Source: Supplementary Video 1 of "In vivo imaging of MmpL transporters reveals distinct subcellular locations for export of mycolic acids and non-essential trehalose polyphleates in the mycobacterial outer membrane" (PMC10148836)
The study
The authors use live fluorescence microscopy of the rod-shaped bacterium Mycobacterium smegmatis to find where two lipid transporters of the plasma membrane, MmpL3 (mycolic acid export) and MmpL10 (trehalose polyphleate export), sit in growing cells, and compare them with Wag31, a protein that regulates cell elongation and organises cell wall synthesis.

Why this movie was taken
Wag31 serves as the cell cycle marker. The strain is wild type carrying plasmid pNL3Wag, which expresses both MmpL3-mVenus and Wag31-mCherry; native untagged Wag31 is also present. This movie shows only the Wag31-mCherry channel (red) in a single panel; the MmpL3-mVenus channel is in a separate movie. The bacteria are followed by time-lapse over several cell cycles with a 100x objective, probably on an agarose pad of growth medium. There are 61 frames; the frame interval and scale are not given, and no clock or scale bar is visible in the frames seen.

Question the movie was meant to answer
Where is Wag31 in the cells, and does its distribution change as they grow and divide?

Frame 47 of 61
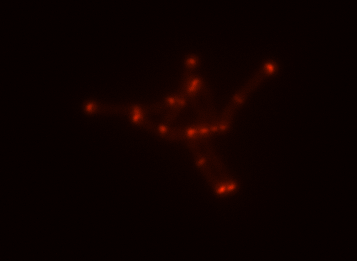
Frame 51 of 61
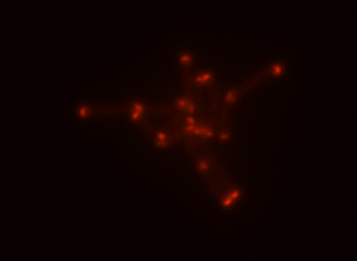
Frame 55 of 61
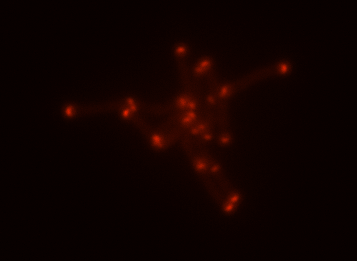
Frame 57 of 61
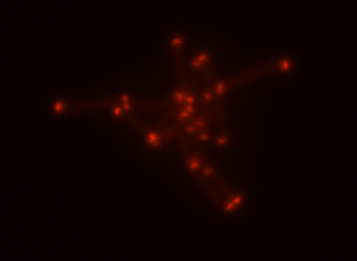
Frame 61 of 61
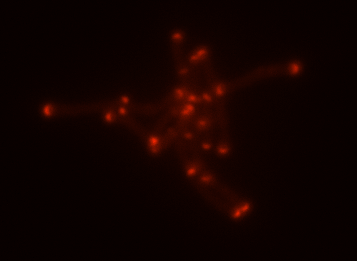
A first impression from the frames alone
A cell at the colony edge loads Wag31 at its division site but stays straight while its nascent poles appear to slide apart. Seen: Wag31 appears at this site by about frames 44-45. The arm shows no clear kink through frame 61, whereas clearly snapping cells bend about two to four frames after loading. In frames 55-61 the site's three spots spread apart, with one moving off the long axis, which is the pattern expected if daughter ends slip sideways past each other. Established: M. smegmatis daughters usually separate by a sudden V-snap when the outer wall breaks under stress. Inference: this arm has a free end and seems to touch only one neighbour at the site, so tight packing alone is a weak explanation for the missing snap. A slower wall-cutting or sliding separation may exist, or the neighbour's pole at the site may splint the joint. Late division without separation is also possible.

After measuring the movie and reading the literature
Dividing bacterium barely bends; ends later slide past
One mycobacterium at a colony edge divides with only a brief, small bend instead of a lasting V, and several frames later the two new cell ends slip past each other; near-straight division is already described in this species, and one similar case was seen in another movie.

Mycobacteria usually finish division with a jerk: the outer wall breaks on one side and the daughters flip into a V. The first reader saw one cell at the colony edge that seemed to skip this, and whose new ends later slid apart.

The cause cannot be tested here: no wall label, no mutant, unknown frame interval, and one such cell in this movie.

The slide itself is real. Wag31 reaches the site at frame 44, just after MmpL3 in the paired movie (frames 42-43). Three spots are resolved from frame 53. One is the neighbour's growing pole; two are the daughters' new ends. They separate from 5.8 to 12.4 px over frames 53-61, mostly across the cell axis, and their order along it reverses. The cell is about 13 px wide. The right daughter starts its own septum at frames 60-61, which argues against unfinished division.

The claim of no kink needs correcting. The joint bends about 22 degrees at frame 47 and relaxes to 6 degrees by 50. Three of three measured snaps in the movie reach 44-61 degrees and stay bent. The brief kink comes three frames after loading, as in those snaps, and septal MmpL3 has fallen by 48. I infer ordinary separation with rotation resisted. Against this, the whole colony shifted between frames 46 and 47, so a neighbour may have imposed the bend.

A second near-straight joint, in S3, stays within 10 degrees over frames 26-37, then slips at 41-42. No other pole lies at that joint, the nearest being about 25 px away, so a splinting pole is not strictly needed, though neighbours touch the inner daughter. Two joints in S5 also end with ends passing, but both were already bent. Overall 4 of 8 inspected joints show crossing; a snapped joint in S1 does not clearly slip over 12 frames, one S3 joint is only offset, and two cannot be scored. The slip is not a general rule. In S1 the neighbour's pole moves along the joint as the left daughter's end is displaced and may help push.

A slow cutting mode is not needed. Zhou and colleagues (2016) described straight separation in M. smegmatis, as fast as V-snapping and promoted by confinement and adhesion. A lag before new-pole growth is known and could explain the delay.

The source paper treats separation as V-snapping only. This is a further example of a known mode, plus a delayed slip seen in two near-straight joints. Interest is low.

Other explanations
1. Neighbour's pole wedges or splints the joint: about 20% as main cause, and likely a contributor in S1. For: the pole travels from +6 to -19 px along the arm and its perpendicular distance grows from about 8 to 14 px. Against: at the S3 joint no other pole lies at the joint; the nearest is about 25 px away at frames 36-38. That neighbour still lies along the inner daughter and could push. The S5 upper-right joint slips with no neighbour visible, but it was bent, so it does not test the splint. Single-cell channels would be needed.

2. Slow enzymatic or sliding separation, a new mode: about 5%. For: 9 frames pass between loading and resolved ends. Against: the kink and MmpL3 fall come by 47-48; published straight separation is fast. Not directly tested.

3. Late or incomplete septum through frame 61: about 3%. Against: the ends overlap by 4.6 px and the right daughter starts its own septum at about (149,108) in frames 60-61.

4. All spots are neighbours' poles, or noise: about 2%. Against: only one is the neighbour's, tracked from before frame 53; MmpL3 shows both ends.

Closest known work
PMC4999543 (Zhou et al., mBio 2016), passages opened: nearest. Same: M. smegmatis daughters sometimes separate "straight", within 20 ms, favoured by confinement and by adhesion at the septum; a V-dividing mother can have a straight-dividing daughter. Different: no Wag31 or MmpL3 marker and no later slip of new ends in the passages read; its supplementary figures and movies were not seen. Left as new: only the delayed slip, in 2 near-straight joints.

PMC6978421 (Hannebelle et al., 2020), passages opened. Same: abrupt separation of about 100 nm and a lag before fast new-pole growth. Different: no slip in the passages read.

PMC2818839 (E. coli daughters on agar), passages opened. Same: daughters slide side by side after fission, set by interactions with the surface. Different: another organism and envelope.

PMC3989709 (review), passages opened: no straight or sliding mode in what was returned.

PMC2262848, PMC3585148, PMC9897464 (RipA): search results only, not opened.

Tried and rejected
Stage drift, splice or scaling as cause: rejected, since the distance is internal and both channels agree. Splint as a strict requirement: weakened by S3, not by S5 (those joints were already bent). Slip as a general rule: not supported, 4 of 8 joints, with one snapped joint showing no clear slip in 12 frames. Septal MmpL3 as an exact clock: limited by saturation in 44-46 and later fluctuation. Edge-line bend on the right side: noisy. S5 angles and distances were not measured (images inspected only). The 2019 Nature Physics paper on mycobacterial division mechanics was not found in the open collection.

